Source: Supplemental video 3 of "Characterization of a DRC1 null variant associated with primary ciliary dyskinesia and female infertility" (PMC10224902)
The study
The authors examine a woman with clinical features of primary ciliary dyskinesia and unexplained infertility, who is homozygous for a nonsense variant in DRC1 (c.352C>T, p.Gln118*). DRC1 encodes a part of the nexin-dynein regulatory complex of the ciliary axoneme. They study the movement and ultrastructure of her nasal cilia, and gene and protein expression in her nasal cells.

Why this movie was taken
It is one of four example clips used to describe ciliary beat patterns. The text cites it for the patient's cells; the caption does not name the donor. Cells were brushed from the nose, placed in Medium 199, kept at 37 °C until analysis and filmed live on an inverted microscope with a high-speed camera. No fluorescent marker or stain is described. Single panel, no labels. Recording was at 300 to 400 frames per second; the exact rate, playback speed and scale are not given.

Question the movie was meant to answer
Do the cilia at the edge of these cells move, and if so, with what pattern?

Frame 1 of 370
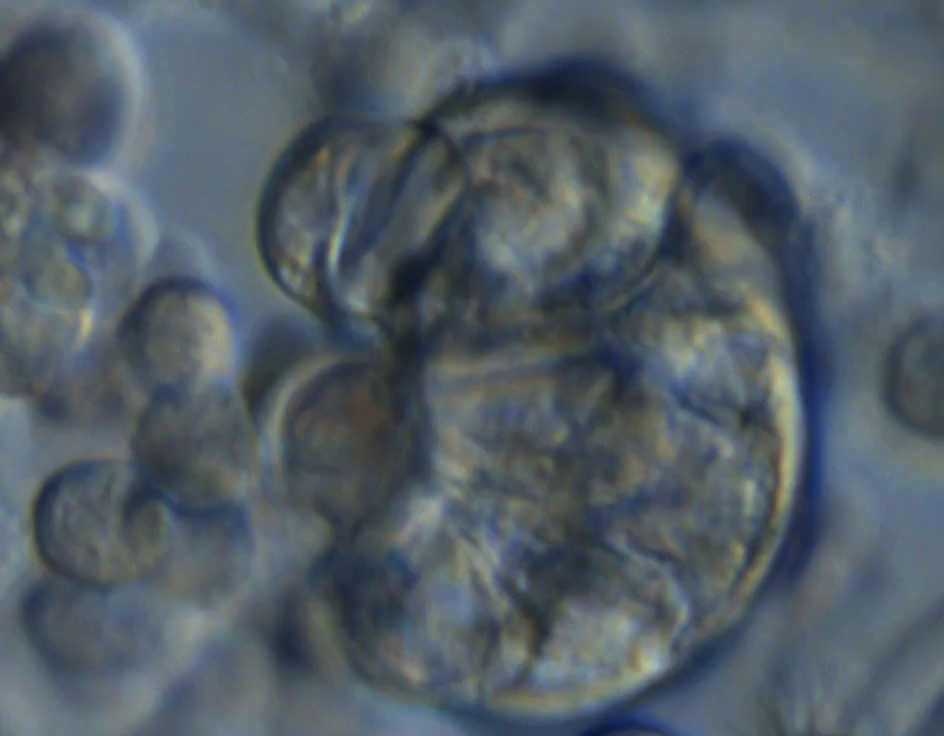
This is a clump of airway epithelium brushed from the nose, in which multiciliated cells would normally each carry a couple of hundred motile cilia on the apical surface. In a healthy cilium, dynein arms slide neighbouring microtubule doublets along each other, and the nexin-dynein regulatory complex links the doublets and helps restrain and coordinate that sliding so that it becomes bending. DRC1 is a core part of the complex. In other DRC1-deficient patients, many cilia still beat, often stiffly and with reduced amplitude, and some axonemes lose their doublet alignment. The recording therefore asks whether the cilia move at all and, if they do, whether they make a full bend and recovery stroke. The caption does not say whether these cells are the patient's.

Here the cells remain joined in a compact, folded cluster with bulging lobes and a cleft on one side, probably because the torn sheet has rounded up in the medium. Separate round cells beside it may be shed epithelial or inflammatory cells; without a stain I cannot tell. Most of the cluster's outer border is smooth, with no clear ciliary fringe. Fine hair-like texture lies just beyond its upper flank and near its lower edge, possibly out-of-focus cilia. A single frame cannot show whether anything beats.

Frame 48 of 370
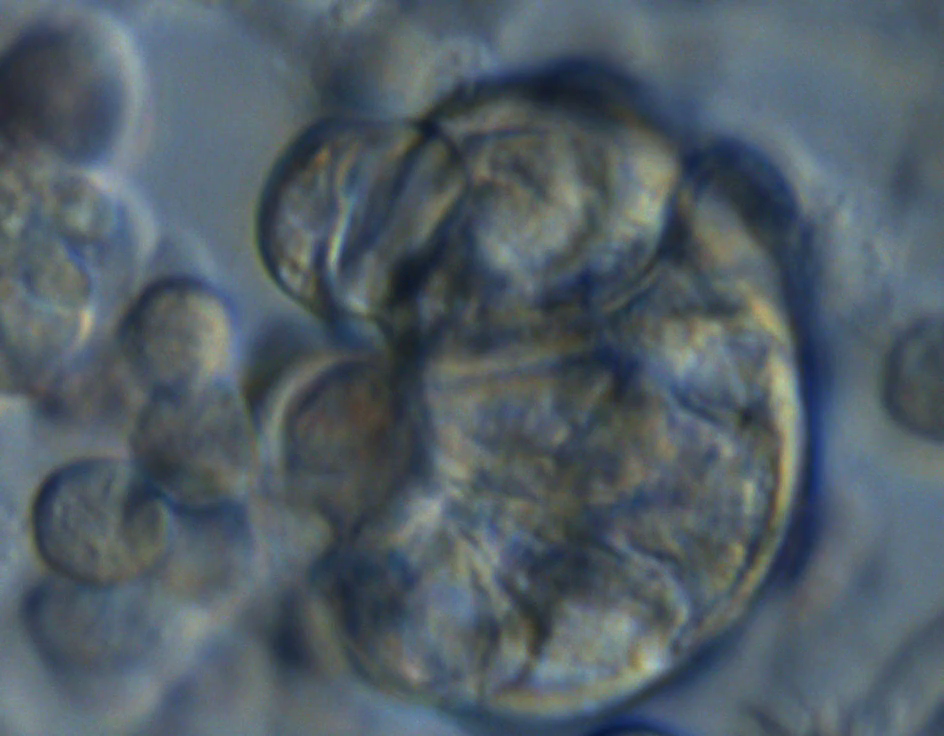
The cilia in the small tuft near the lower edge of the field are beating, and regularly. The upright fan seen at the start falls into a splay and rises again about every 8 to 9 frames, so roughly five and a half beats have passed and the tuft is now caught splayed. The shafts on the side nearer the cluster swing through nearly 40° in this view, while the neighbouring cells rock by only about 1% of their width. Motion so large, smooth and repeatable points to dynein bending these axonemes, not to drift or to passive tilting by fluid.

The two halves of the beat differ. The shafts drop outward in three to four frames and take about five to come back, so the outward sweep is probably the effective stroke; in nasal cilia that stroke is normally the faster one (PMC7312665). If every frame recorded at 300–400 per second were here, this beat would run at 35–47 Hz, above the 8–25 Hz reported for airway cilia at 37 °C (PMC7312665). Frames have therefore probably been left out, and the rate cannot be read in hertz.

The fuzzy fringe on the cluster's upper flank shows no beat. If it is ciliary, those cilia are still or too blurred to judge.

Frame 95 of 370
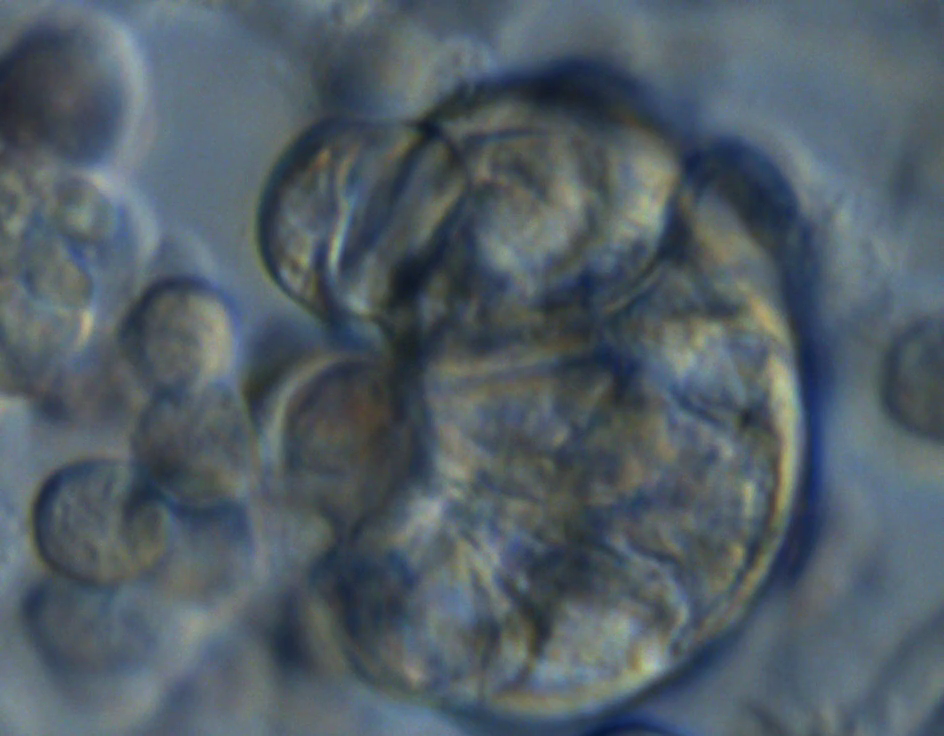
The ciliary tuft near the lower edge keeps beating. One more full swing, upright to splay to upright, finishes by about frame 53. From about frame 58 the same cycle takes only about three frames. The cilia are unlikely to have tripled their rate at one instant: the slower rocking of the round cells also becomes abrupt at that moment, so the recording probably skips ahead between later frames. On that reading, about 14 beats fit into this interval, and it ends with the tuft splayed.

The shafts still pass between nearly upright and about 40° of tilt, so dynein is driving a sustained two-way swing. With only about three views per cycle, the fast outward sweep and slower return can no longer be separated.

The main cluster holds its shape. The round cells beside it rock very slightly at first, about once every 13 to 16 frames and so more slowly than the tuft, and begin to creep toward the cluster by about 1% of their width. Fluid pushed by other, unseen cilia could do this, but vibration or convection could too. The cluster's smooth border shows no cilia to judge.

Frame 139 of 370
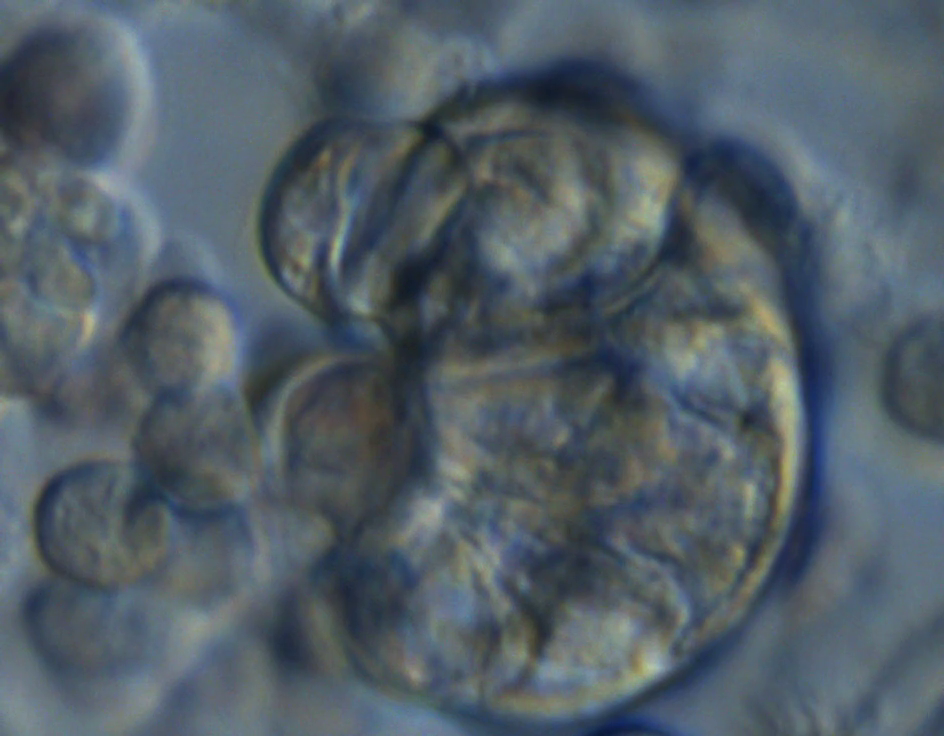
The ciliary tuft near the lower edge is still beating at the same pace, about one cycle every three frames, so roughly 15 more beats pass here. Its shafts happen to be caught nearly upright now, as a tighter fan. Over the interval they cover the same span as before, from almost upright to nearly 40°, so neither the rhythm nor the reach of this dynein-driven swing has visibly run down.

The tuft's shape changes mainly through the lean and spread of its shafts, and I cannot see a clear curling recovery stroke. That could mean stiff bending, as reported in other DRC1-deficient cilia (PMC13177200), but a normal stroke viewed obliquely, cut off by the field edge or sampled only three times per cycle would look similar.

The round cells beside the cluster continue to creep toward it, now by a few per cent of their width, while the cluster shifts less. Its smooth border still shows no ciliary fringe to judge.

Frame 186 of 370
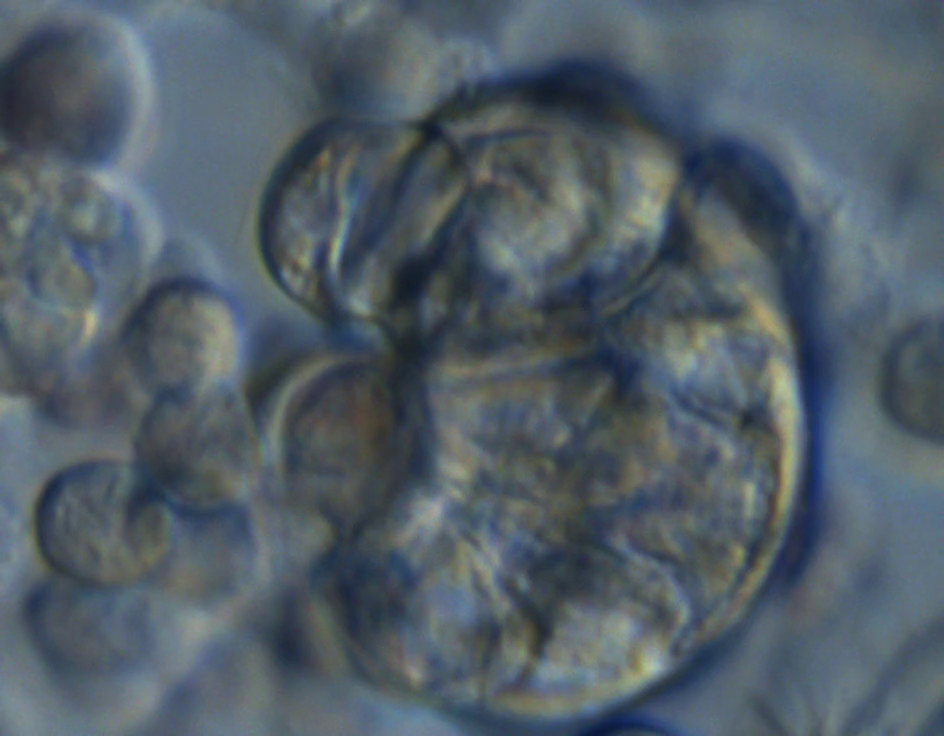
The ciliary tuft near the lower edge beats through about 16 more cycles, the steadiest three-frame rhythm so far. It is now caught partly open, between the upright fan of the last note and the wide splay around frame 95. A repeated cycle of this regularity is what self-sustained dynein switching from one side of the axoneme to the other produces; random jostling would not keep time.

As the tuft opens, the shafts look fairly straight. They may be pivoting near their bases with little bend along their length, which is what poorly restrained doublet sliding might produce. However, they may also be swinging through the focal plane, so a bend toward or away from the viewer would be hidden. Straightness here is only a hint of stiffness, and I still cannot identify a recovery curl. Most of the swing is in the shafts on the side nearer the cluster; those on the far side keep a steadier lean, which could be uneven beating or simply the viewing angle.

The round cells beside the cluster go on creeping toward it and rocking slightly.

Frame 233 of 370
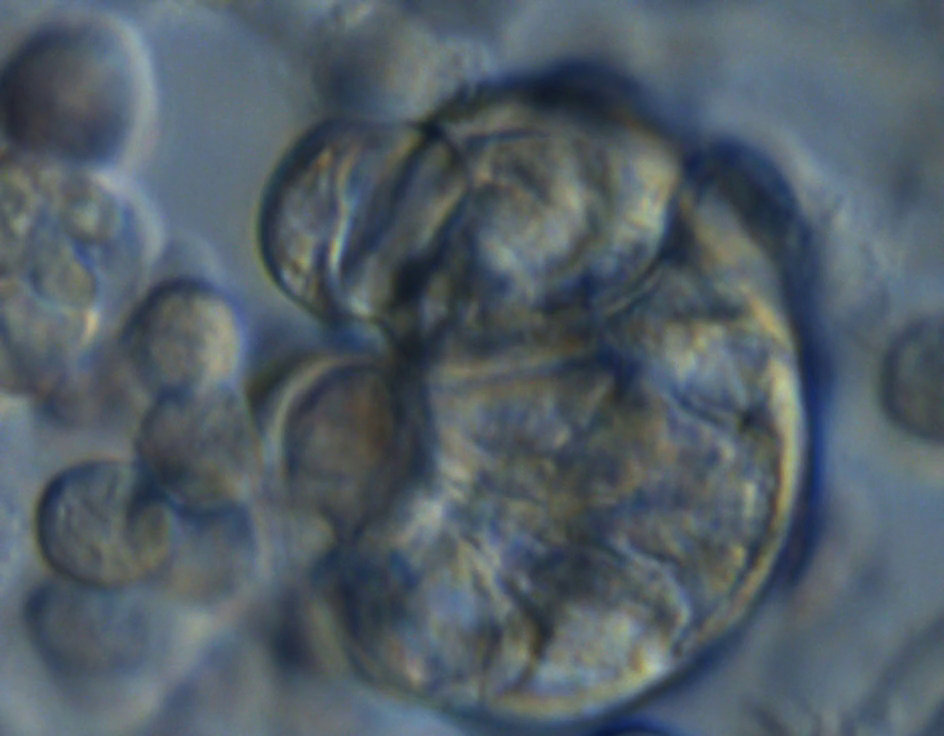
The cilia in the tuft near the lower edge complete about 16 or 17 further beats at the same rhythm and are caught here splayed. The few distinct shafts do not mark a slow collapse: within each cycle of about three frames the tuft passes through upright and splayed postures, and this is simply the low part of one beat. Dynein activity therefore continues without a visible pause.

The shafts probably swing partly out of the focal plane or beyond the field edge when they are low. That weakens my hint of stiffness from their straight look, because a bend along the line of sight would be hidden. The tilt in this view still spans about 35–40°, but I cannot turn that into a true amplitude, and no recovery curl can be resolved.

The round cells beside the cluster have crept a little farther toward it. The blurred fringe on the cluster's upper flank shows no stroke.

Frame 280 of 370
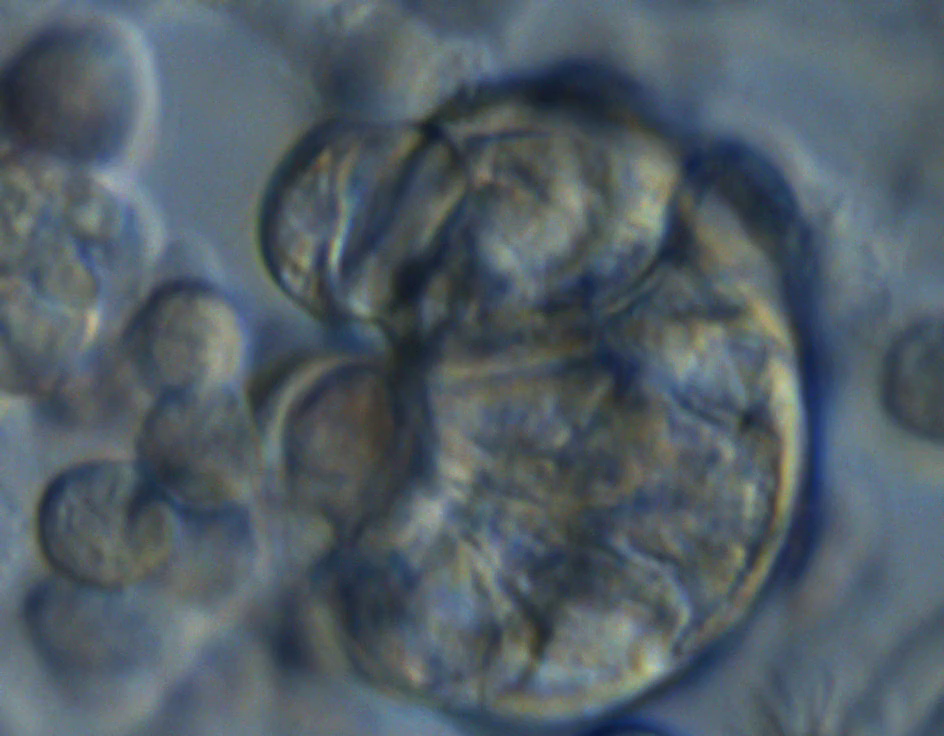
The cilia in the tuft near the lower edge are still beating and are caught in the upright part of the cycle, much as around frame 139, with several shafts traceable. The fan has risen and fallen many times since the last note, so this posture is one phase of continued cycling, not a slow recovery from the low posture before it. The shafts were neither lost nor stuck down.

The rhythm is less clean than before when sampled this sparsely, so I would not read a change of rate into it. Repeated return to the same postures fits dynein driving these axonemes through a recurring path. Whether the nexin-dynein links shape that path normally remains open: I cannot see a distinct recovery curl or measure true amplitude or rate.

The round cells beside the cluster have now crept toward it by roughly 5–10% of their width since the start. The cluster has shifted less, so the creep is not simply movement of the whole view.

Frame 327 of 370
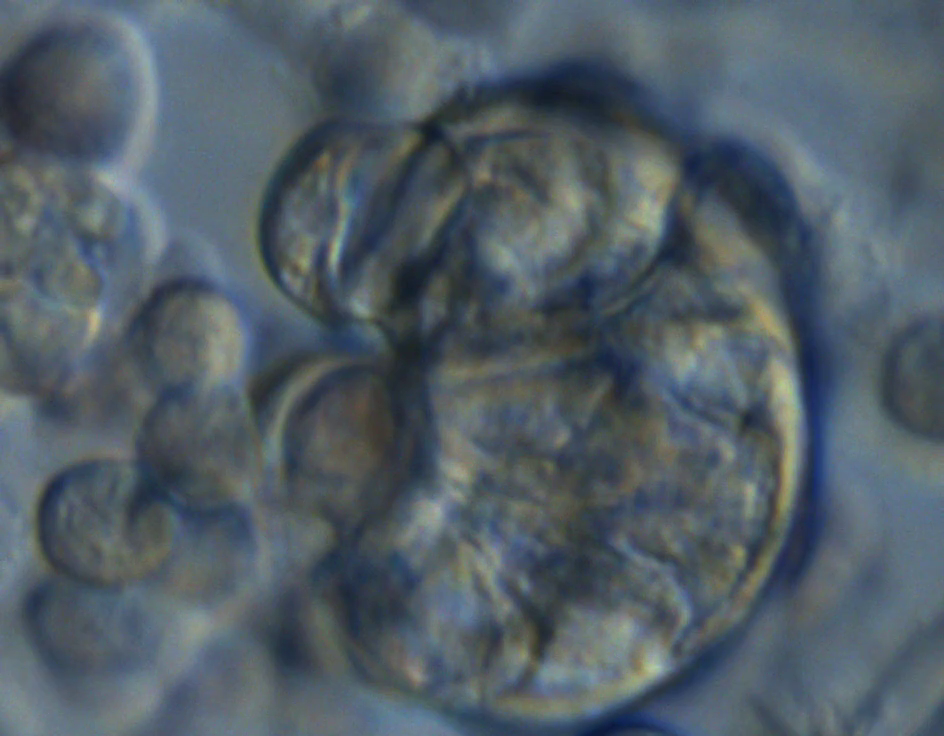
The cilia in the tuft near the lower edge go through many swings here, not one or two. In consecutive frames just after the last note the fan closes and opens again about every three or four frames, and the interval ends with the shafts splayed. Roughly 15 beats probably pass. An upright fan can be found again at many spacings, so the gap between two chosen upright frames gives no beat rate, and without a known frame spacing none can be given in hertz.

Even a normal rate would not show that the nexin-dynein links are intact. In another patient lacking DRC1, nasal cilia beat at a normal frequency but with reduced amplitude (PMC9298917). Here the shafts still cover about 35° in this view and show no clear recovery curl, and some may be tilting along the line of sight.

The round cells beside the cluster continue their slow creep toward it; the cluster's border stays smooth and without visible cilia.

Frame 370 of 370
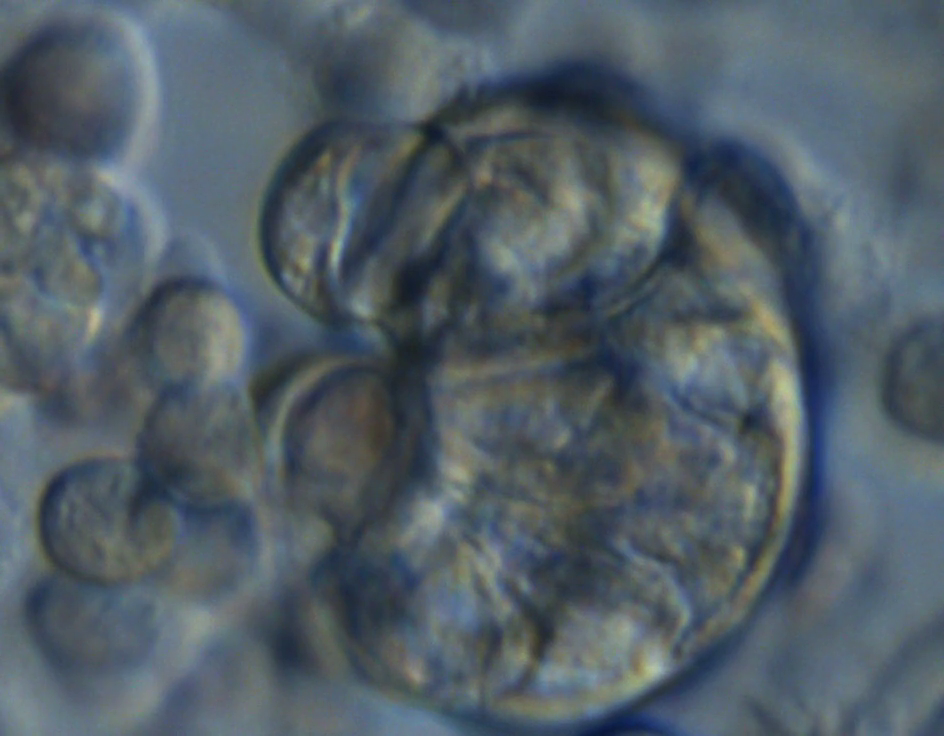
The cilia in the tuft near the lower edge beat to the end of the clip. Nearly upright fans (frames 366 and 369) and outward splays still alternate, and the last frame catches the tuft splayed. The tilt still ranges from about 5° to nearly 40°, as in the first beats, so these axonemes have not visibly tired. The swing is too sparsely sampled here for its rhythm to be timed.

These cilia are therefore motile. I still see no clear recovery curl, which could reflect the stiff, shallow bending expected when nexin-dynein links are defective, or just an oblique view of a normal stroke. This tuft alone cannot tell the two apart.

The round cells beside the cluster still rock slightly back and forth, but their creep toward it has nearly stopped. The rocking could come from unseen beating cilia or from vibration. The fuzzy texture along the cluster's upper flank looks as it did at the start, so if it is ciliary, it is not visibly beating.

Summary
Multiciliated nasal cells move fluid when axonemal dyneins slide microtubule doublets. The nexin-dynein regulatory complex, which includes DRC1, helps restrain and coordinate that sliding so that it becomes bending. Here a folded epithelial cluster lies among round cells, and the only cilia with traceable shafts form a small tuft near the lower edge of the field.

The tuft beats throughout. In the first 58 or so frames it completes a cycle every 8 to 9 frames: its shafts fall from nearly upright to about 40° of tilt in three to four frames and return in about five. After that the cycle takes about three frames. The round cells' rocking becomes abrupt at the same moment, and the paper's normal example jumps at the same frame number, so the file probably skips ahead there; the cilia did not suddenly speed up. If every recorded frame were present, the early beat would be 35–47 Hz, above the 8–25 Hz reported for airway cilia at 37 °C (PMC7312665), so neither the beat rate nor the clip's real duration can be given.

The main cluster's border is smooth, and the fuzzy texture on its flanks shows no beat of its own. The round cells beside it rock slightly and creep toward it by roughly 5–10% of their width.

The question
The movie answers it partly. Some cilia move: the tuft swings regularly between fan and splay, faster outward than back, with similar reach at the start and the end. Its regularity and large angle, next to cells that rock by only about 1% of their width, make active dynein-driven beating far more likely than passive rocking. I cannot say whether the waveform is normal, stiff or reduced in amplitude, because the shafts are blurred, cut off by the field edge and possibly tilted toward the viewer. Most of the cluster's edge shows no beating, but since no cilia are clearly resolved there, this is not proof of paralysis. The donor is unnamed, so the movie alone cannot link this motion to the DRC1 variant.

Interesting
1. The tuft's outward sweep is quicker than its return (frames 1 to 53), as an effective and a recovery stroke would be, yet its shafts look fairly straight. I am fairly sure of the timing, but my confidence in stiffness is low: poorly restrained doublet sliding or an oblique view could explain it. Side-on high-speed imaging with shaft tracing, in patient and control cells, would measure curvature and amplitude.

2. The round cells beside the cluster rock about once every 13 to 16 early frames, more slowly than the tuft, while a round cell on the cluster's other side rocks about every 8, close to the tuft's rhythm. Different groups of unseen cilia may be pushing them at different rates, though only a few cycles are seen and vibration is possible. Tracer beads, with and without a dynein inhibitor such as ciliobrevin D, would help separate these and explain the creep toward the cluster.

3. The cluster's border lacks visible beating cilia, while fine converging lines run inside its lower part. The ciliated apical face may be folded inward, or the border cells may have few or motionless cilia, and the lines may only be cell borders or creases. This is a guess; in culture, nasal explants usually round up with their cilia facing outward (PMC5364668). Focusing through the cluster, then staining acetylated tubulin and an apical junction marker, would show which way the cells face.

